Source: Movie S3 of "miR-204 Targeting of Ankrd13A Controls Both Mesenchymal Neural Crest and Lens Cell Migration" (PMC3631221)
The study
The authors raise or lower the activity of the microRNA miR-204 in medaka fish embryos and in cultured human cells, and test what it does in neural crest and lens cells.

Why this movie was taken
It is the miR-204 overexpression condition of a live-imaging set that also has a control and a knockdown movie. The embryo was injected with a miR-204 mimic and carries the olTrpm1:GFP transgene (green), used to mark neural crest cells; the Trpm1 gene hosts miR-204. The related figure describes a dorsal view of the trunk from about stage 24. Single panel. Methods: z-stacks every 5 min at 27°C, 2 µm steps over 98 µm, shown as maximum projections. The printed clock (read as h:min:s:ms) runs from 5 min to 6 h 40 min. No scale bar; the recorded area was 436.8 × 332.8 µm, but whether this file shows all of it is unsure. The frames do not label the treatment, the orientation or which cell was tracked.

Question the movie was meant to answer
How do the position and shape of individual GFP-marked neural crest cells behave over time when miR-204 is overexpressed?

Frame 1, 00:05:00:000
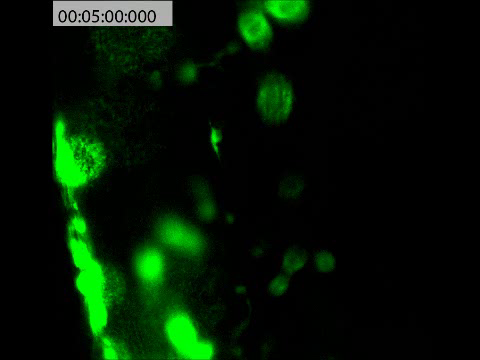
Neural crest cells arise at the dorsal edge of the neural tube, loosen from their neighbours and crawl away to become pigment cells, neurons, glia and other types. Crawling normally requires a cell to polarise, push out actin-driven protrusions, grip the matrix and retract its rear. Here olTrpm1:GFP marks the crest. The Trpm1 gene also hosts miR-204, a microRNA that represses sets of target mRNAs, and the injected mimic raises its level. The test is whether excess miR-204 changes how far individual cells travel and how they hold their shape. GFP reports the transgene, not miR-204 activity.

At the start, the labelled cells are in two arrangements. Along one side they form a dense, very bright file, its members crowded end to end and hard to separate; this is possibly crest near the midline, though orientation is unmarked. Away from it, cells lie scattered, and most are round or oval with few visible protrusions. One small cell is spindle-shaped with pointed ends, and another extends a thin process toward a small GFP-positive body, so some cells are polarised. The largest ovals, one of them striped, may not be crest. Roundness could mean weak adhesion, division or poor health, or partly blur from depth; a single frame cannot show migration.

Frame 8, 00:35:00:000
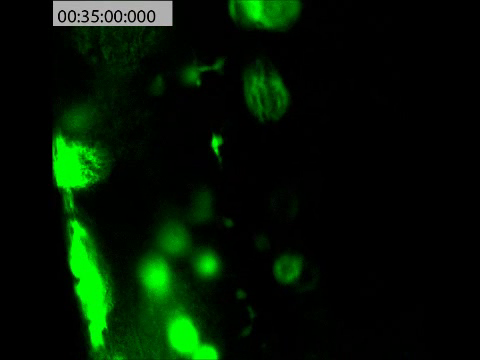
The small crest-like cells are mostly holding position while remodelling their protrusions. The spindle-shaped cell keeps one pointed end, which faces the way the tissue is drifting, and briefly shortens and broadens its body; its small displacement roughly matches that of nearby specks, so tissue drift could explain it, and which end is front or rear cannot yet be told. The cell with a thin process pulls its far GFP-positive body much closer, and the link becomes shorter and thicker. This suggests actomyosin retraction with little advance of the cell body, although that far body could be a separate cell.

The rounded bodies rearrange more. One elongated oval resolves into two by about 20 min and the two then move apart, either through division or because overlapping cells separate; no chromosome label distinguishes these. Conversely, two linked round cells come together into one ring-like profile, by contact or overlap in the projection. They shift without visible protrusions, so passive displacement or blebbing is possible. Half an hour of this, without the control movie, cannot assign any of it to miR-204.

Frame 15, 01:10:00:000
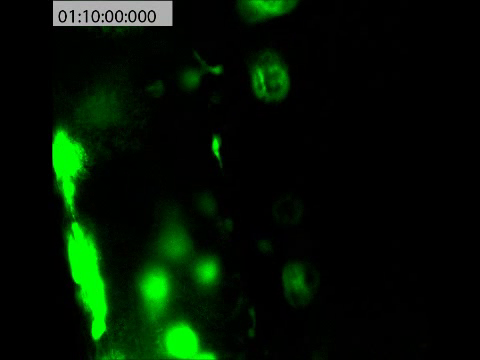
Two small crest-like cells keep remodelling their processes with almost no net travel, so they can still build protrusions even though these are not pulling them forward. The spindle cell slims back to a narrow body with the same single pointed end, so its earlier broadening was temporary. Beside the round, hazy body, a new thin process is clear by 0:55 and lengthens from the existing branch, while the GFP-positive end opposite rounds into a knob. This branched element now looks offset from the round body, so it is probably a separate cell, which weakens my earlier idea of a cell retracting its process.

The rounded bodies stay rounded. Several shift slightly in the same direction, consistent with passive carriage. The striped oval moves the opposite way and shortens, its stripes becoming rings; movement during each z-stack could create such repeated outlines.

In the dense file, the upper mass narrows, mostly after 1:00, as its link to the lower block fills in. Crest cells could be compacting along the file, but embryo tilt is equally plausible.

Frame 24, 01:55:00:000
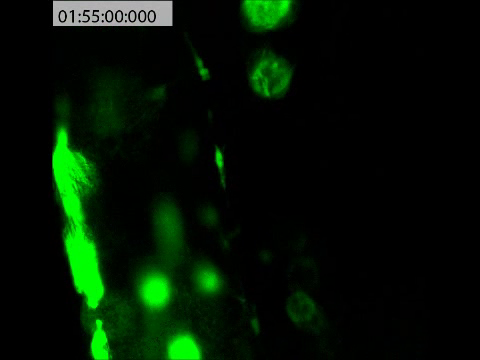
Two elongated crest-like cells are straightening while travelling little. The branched cell pulls in its side knob and lengthens its opposite process, becoming a thin bipolar cell. The spindle cell also lengthens, by about a third. Both, with a fainter cell further along, now lie on one line, so a tissue boundary or matrix track is probably guiding them. The spindle cell shifts somewhat further than the nearest drifting specks and rounded cells, so drift explains most of its displacement but perhaps not all. Excess miR-204 therefore need not stop protrusion, though the control is missing.

The round body beside the branched cell dims and leaves by 1:20, confirming they were separate. If the faint body that follows is the same cell, it moves well beyond drift without visible protrusions, and passive carriage cannot explain every rounded body. The striped oval rounds up and its edge roughens.

In the dense file, fine parallel strands bridge the upper blocks before the gap fills, while the far end thins and separates by 1:50. So the file is rearranging, not simply compacting; adhesion loss, stretching or tilt could open this gap.

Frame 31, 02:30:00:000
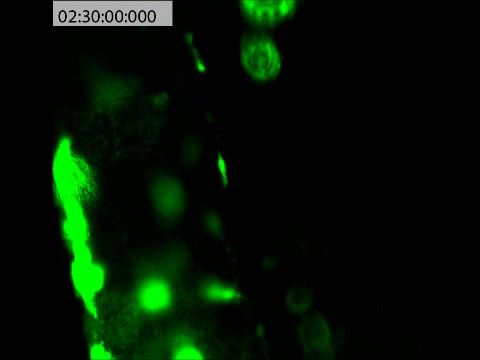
One rounded cell is polarising, so roundness here is not a fixed state under excess miR-204. From 2:00 it bulges toward the line shared by the slender cells, and by 2:30 it is a wedge whose fine tip reaches that line, with its broad rear barely displaced. Local actin-driven protrusion probably extends the front while the rear stays anchored, although a second cell emerging from beneath could look similar.

The slender cells still make little headway. The spindle cell shortens slightly in place; the bipolar cell draws in one end and forms a knob at the other, so neither kept its earlier stretch.

The blurred oval splits into bodies that dim and brighten at different positions, so its apparent advance may be overlapping cells changing depth.

In the dense file, the lower block bulges sideways and sends a tapering strand into the gap, yet the gap widens. This favours stretching or cells separating over compaction, with tilt still possible.

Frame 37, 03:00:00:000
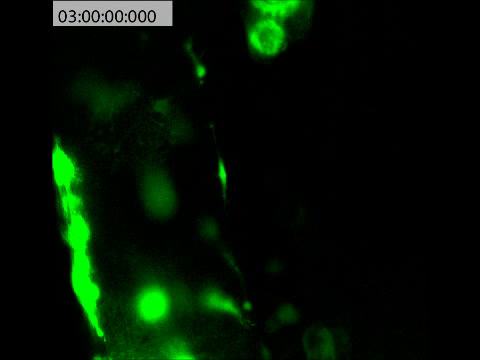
The cells along the shared line are extending along it more than they travel. The wedge-shaped cell keeps its broad rear nearly fixed; its front blunts around 2:40–2:50, then lengthens and bends onto the line by 3:00. A faint oval body nearby gains a long, thin process along the same path, so local matrix or a tissue boundary probably guides both. The bead at the wedge's tip could belong to either cell.

The spindle cell sends fine processes from both ends, while its body shifts about as far as the bright round cell. The bipolar cell's knob swells and short side spikes appear from 2:45. Protrusion therefore persists under excess miR-204; in many cells, competing fronts limit net advance, perhaps also here.

The striped oval becomes a smaller ring and moves against the general drift, fastest after 2:50, without visible protrusions.

In the dense file, the side strands vanish and the upper part thins into gaps while the tail lengthens beyond drift. This favours stretching or loosening, although tilt remains possible.

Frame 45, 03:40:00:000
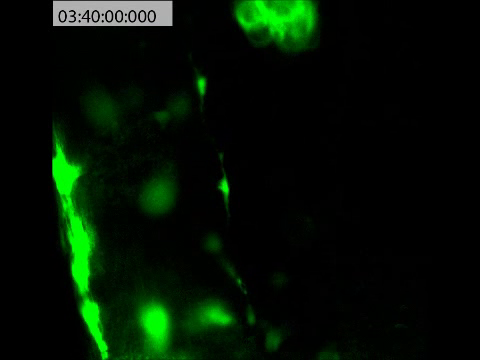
The wedge-shaped cell extends and then withdraws its front, so this protrusion does not carry it forward. Its tip reaches further along the shared line by 3:15, breaks into bright beads at 3:20 and is mostly gone by 3:40. Adhesion was probably too weak or short-lived to support traction, or the cell was probing. Its rear moves only about as far as its neighbours, consistent with shared drift. The bead beside its tip persists and lengthens, so it was not the wedge's front.

The bipolar cell's knob becomes a compact body with a process at each end. The spindle cell draws in one long process while sprouting a side spike. Both remodel under excess miR-204 without clear independent travel.

The ringed cell moves against the drift into neighbouring rounded cells, mostly after 3:25, while others descend beside it, suggesting a cluster turning over or rearranging.

In the dense file, a notch from 3:20 narrows to a neck above the tail, and the tail drifts further than the upper block, supporting stretching. Tilt is still possible.

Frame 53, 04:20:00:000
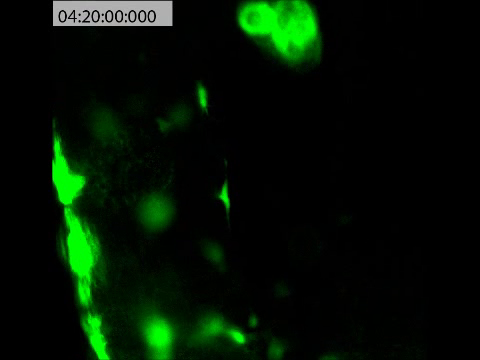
Several cells on the shared line are withdrawing long processes while the wedge cell tries again, so protrusion is cycling rather than lost under excess miR-204. The faint oval's process shortens mostly between 3:45 and 4:00, leaving a blunt, tapered body, and the bipolar cell loses its long tips to become a short spindle. Actomyosin retraction after weak adhesion would fit, although a shift in depth could hide thin tips. The spindle cell keeps its end processes and side spike, and its body moves no further than the drifting round cells.

The wedge cell sends a thin front toward the line by 4:00, and by 4:15 a bright, compact lobe lies ahead of a dimmer rear. Cell contents may be flowing forward, which would be real advance and qualifies my view that its protrusion does not carry it. A second cell emerging from beneath is equally possible.

In the dense file, the upper connection pinches to a point and the tail breaks into patches, further favouring stretching or loosening.

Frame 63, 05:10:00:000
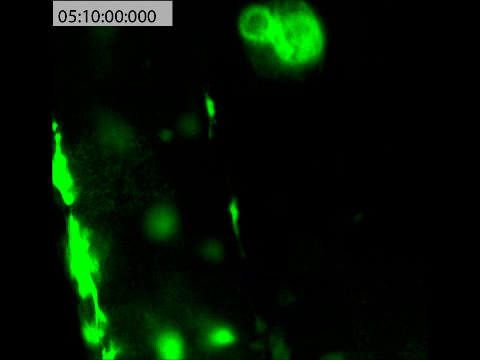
The spindle cell is committing to one end: its side spike is gone by 5:00, the opposite process fades, and by 5:10 it tapers into a single long, thin process along the shared line. Ahead of it, a small cell sends a faint thread back along the same line from about 4:45, which nearly reaches the spindle's tip at 4:55–5:00 and then fades, so both cells may be probing a common path. The spindle's body moves slightly further than the bright round cell beside it, hinting at weak self-propelled advance on top of drift. The bipolar cell also regrows a beaded process at the same end, so polarity persists under excess miR-204.

The wedge cell draws its front lobe back by about 4:55 and becomes one compact body that has moved only with its neighbours, so my suggestion of real advance does not hold. The faint oval broadens away from the line, then rounds up, staying put while others drift, perhaps through adhesion.

In the dense file, a strand grows from the lower block into the gap from 4:35 and joins the tail, so cells there can reconnect as well as loosen. The upper block's bulge vanishes after 5:00, through retraction or a shift in depth.

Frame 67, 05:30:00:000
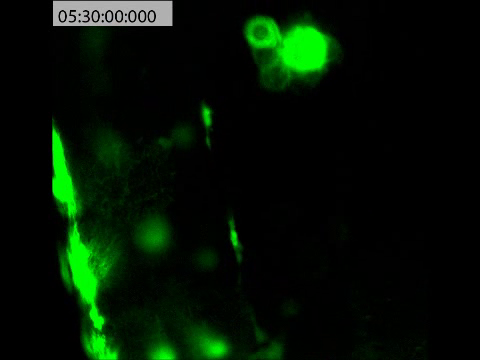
The spindle cell is moving its body into the long process it built earlier, the clearest sign yet of self-propelled advance. Its brightest part shifts about twice as far as the nearby round cell while the process tip moves much less, and a thin process now trails behind. Rear contraction would fit, but GFP-filled cytoplasm could be redistributing within a cell that is still anchored. By 5:30 the faint cell ahead again has a thin process pointing back along the shared line, supporting guidance by a common path. The bipolar cell keeps its beaded tail and only drifts.

In the dense file, the lower block swells by 5:20, then by 5:25 has a fan of fine strands on one flank and a thin sliver on the other, while the upper block tapers toward it. Crest cells may be sending out protrusions, but the scattered cells jump together in the same five minutes, so an embryo shift that exposed both flanks at once is the likelier cause.

The ringed cell now stays with its cluster, so its independent movement has paused, and a fainter ringed body has come into view beneath it by 5:25.

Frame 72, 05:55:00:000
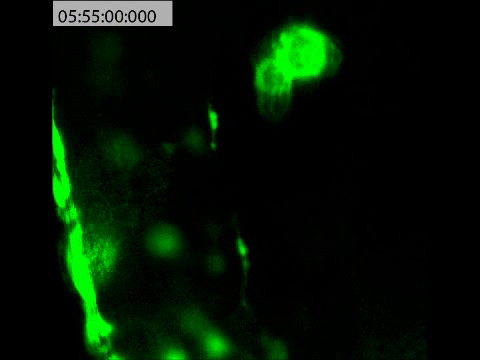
The spindle cell is still shifting its contents into its leading process while staying anchored at both ends. Its brightest part moves about twice as far along the shared line as the nearby round cell, mostly by 5:45. The thin rear stays attached and moves little more than the drift, so GFP-filled cytoplasm may be flowing forward as much as the whole cell is crawling. The front process lengthens and its tip comes to meet the faint process of the cell ahead at about 5:35–5:45, so the two cells may be touching; by 5:55 that faint process has dimmed, in the same interval as a common sideways jump of the scattered cells, which is not migration. The bipolar cell holds its beaded tail and only drifts.

The ringed cell's pause seems to end: the ring sits beside its large neighbour until 5:40, with a fainter ringed body below it, then a bright ringed body appears almost a cell diameter lower by 5:45, streaked by 5:50. Passive slipping or rolling would fit such speed better than crawling, but the underlying body brightening or overlapping could look the same.

In the dense file, strands bridge the two blocks as the upper block thins and opens internal gaps, consistent with stretching, or tilt.

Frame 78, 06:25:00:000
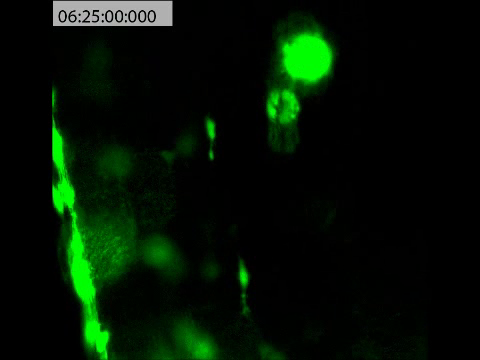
The spindle cell has now released its rear and advanced its body, so excess miR-204 does not prevent a full step of crawling in this cell. Its trailing link is lost by about 6:05, and a faint GFP-positive spot stays behind and only drifts, either a remnant or another cell. Until 6:15 its body barely moves while its front process lengthens and, by 6:00–6:05, reaches the cell ahead as a faint thread. By 6:20 its GFP-filled cytoplasm is spread along the process, before any general movement of the field, and by 6:25 it is gathered into a body well forward. Body and rear edge have both moved two to three times as far as the drifting cells. Rear contraction probably drove this, correcting my picture of a cell still held at both ends. The thread is also lost and the tip only drifts, so the cell shortens onto its front. The bipolar cell just drifts.

The streaked ringed body sinks away from its large neighbour mostly before 6:15, then sharpens into a ring by 6:25 that hardly moves further; passive transport fits better than crawling.

In the dense file, the bridge narrows to a thin strand. The flanking fan broadens and dims abruptly at 6:25, as the whole field shifts, so tilt or a change in depth is likelier there than spreading.

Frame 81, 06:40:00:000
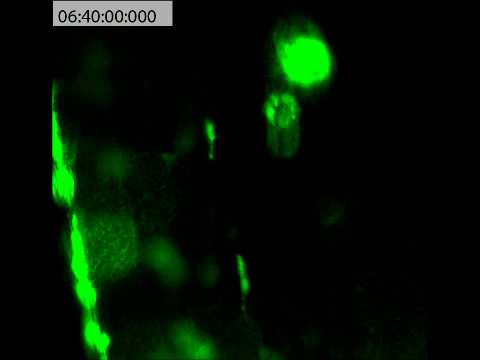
The spindle cell has folded in the front it had just moved onto and is repolarising, so its single step of crawling has not become steady migration. The beaded front process is gone by 6:30, leaving a compact diamond. At 6:35 the cell has two lobes, and by 6:40 it is a slender strip with a shorter, thin front process, its opposite end reaching slightly backward against the drift. Contraction followed by renewed protrusion at both ends fits best. Its front had lately reached the cell ahead, so contact inhibition is one possible trigger: in Xenopus neural crest, N-cadherin contacts suppress protrusion at the contact and favour it at the free edge (PMC2913244). Early division is possible, but no separate daughters are visible. The bipolar cell keeps its tail and its place, so under excess miR-204 these cells remodel far more than they travel, though only the control can show whether that is abnormal.

The ringed body now shifts only as far as its large neighbour, yet the streak below it persists and brightens, so it is probably the fainter ringed body seen there earlier, or repeated movement during each stack, not the trace of one fast drop.

In the dense file, the bridge nearly parts while the upper block fills in, consistent with local loosening or tilt.

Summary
Neural crest cells migrate by polarising, extending actin-driven protrusions, gripping the matrix and retracting their rear. Here olTrpm1:GFP marks them under excess miR-204. From 1:55 slender cells lie along one line, suggesting a shared guide. They repeatedly lengthen, bead and withdraw processes (3:00–4:20). Until about 5:10 the spindle cell moves mostly with the drifting tissue. It polarises toward one end (5:10), shifts its cytoplasm forward (5:30–5:55), meets the process of a cell ahead (5:35–6:05), releases its rear and advances by 6:25, then refolds (6:40). Its distance from the bipolar cell grows by about 60% between 1:55 and 6:40, mostly after 5:10, whereas the bipolar cell only drifts. About half of the spindle cell's whole displacement is shared drift. A wedge-shaped cell extends and retracts without lasting advance (2:30–5:10). Rounded cells mostly drift, but the ringed cell moves independently at times. The dense file opens gaps and re-forms bridges; its most abrupt changes (5:25, 6:25) coincide with shifts of the whole field, so embryo tilt explains part of them, and stretching or loosening may explain the rest.

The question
The movie answers this partly. With the miR-204 mimic, the two best-followed slender cells shift the same way along one path: the bipolar cell by drift alone, the spindle cell by drift plus late movement of its own (5:10–6:25). Their shapes are unstable but stay elongated: spindle, knobbed, beaded or bipolar (1:55, 3:40, 5:30, 6:40). So they neither freeze nor round up permanently, and protrusion and at least one apparent crawling step survive. Many rounded cells show few protrusions, but their crest identity and depth are uncertain. In the companion control movie, one long, thin cell (bright outline about seven times longer than wide) travels steadily, about eight times as far as a nearby round body. Here the spindle cell's bright outline is about three times longer than wide, and it moves only about twice as far as its neighbours. In the knockdown movie the followed cell bends and rounds up repeatedly. This fits weaker, less persistent migration with excess miR-204, but with one followed cell per movie, different views and no scale bar, it cannot establish an effect; drift-corrected tracks of many cells are needed.

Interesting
1. Slender cells share one line, and several extend processes along it (1:55–6:05). A tissue boundary or matrix track could be guiding them, and contact between cells may also matter, because the spindle cell's front folds in (6:30) soon after reaching the cell ahead. The alignment is clear; its causes are guesses. Label laminin, fibronectin, somite borders and vessels, then disrupt the candidate track and measure cell orientation and the outcome of each contact.

2. The ringed and striped rounded bodies move without visible protrusions, sometimes against the drift (2:30–3:40), and a ringed body ends below its large neighbour (6:40). They could be passively carried, blebbing or not crest at all. Confidence is low, because motion during each stack may produce the stripes and overlapping cells may swap; a fainter ringed body already lay there by 5:25. Add crest, membrane and nuclear markers, and image faster in single planes.

3. The dense file parts and reconnects through fine strands, with a fan beside it by 5:25 and a broad textured patch there at 6:40. Crest cells may be loosening or spreading; confidence is moderate for the change, low for the cause. The knockdown movie also has fans of fine strands beside a bright file, so they are not specific to excess miR-204. Image cadherin and membranes in 3D with an independent landmark to exclude tilt, and compare with control embryos.

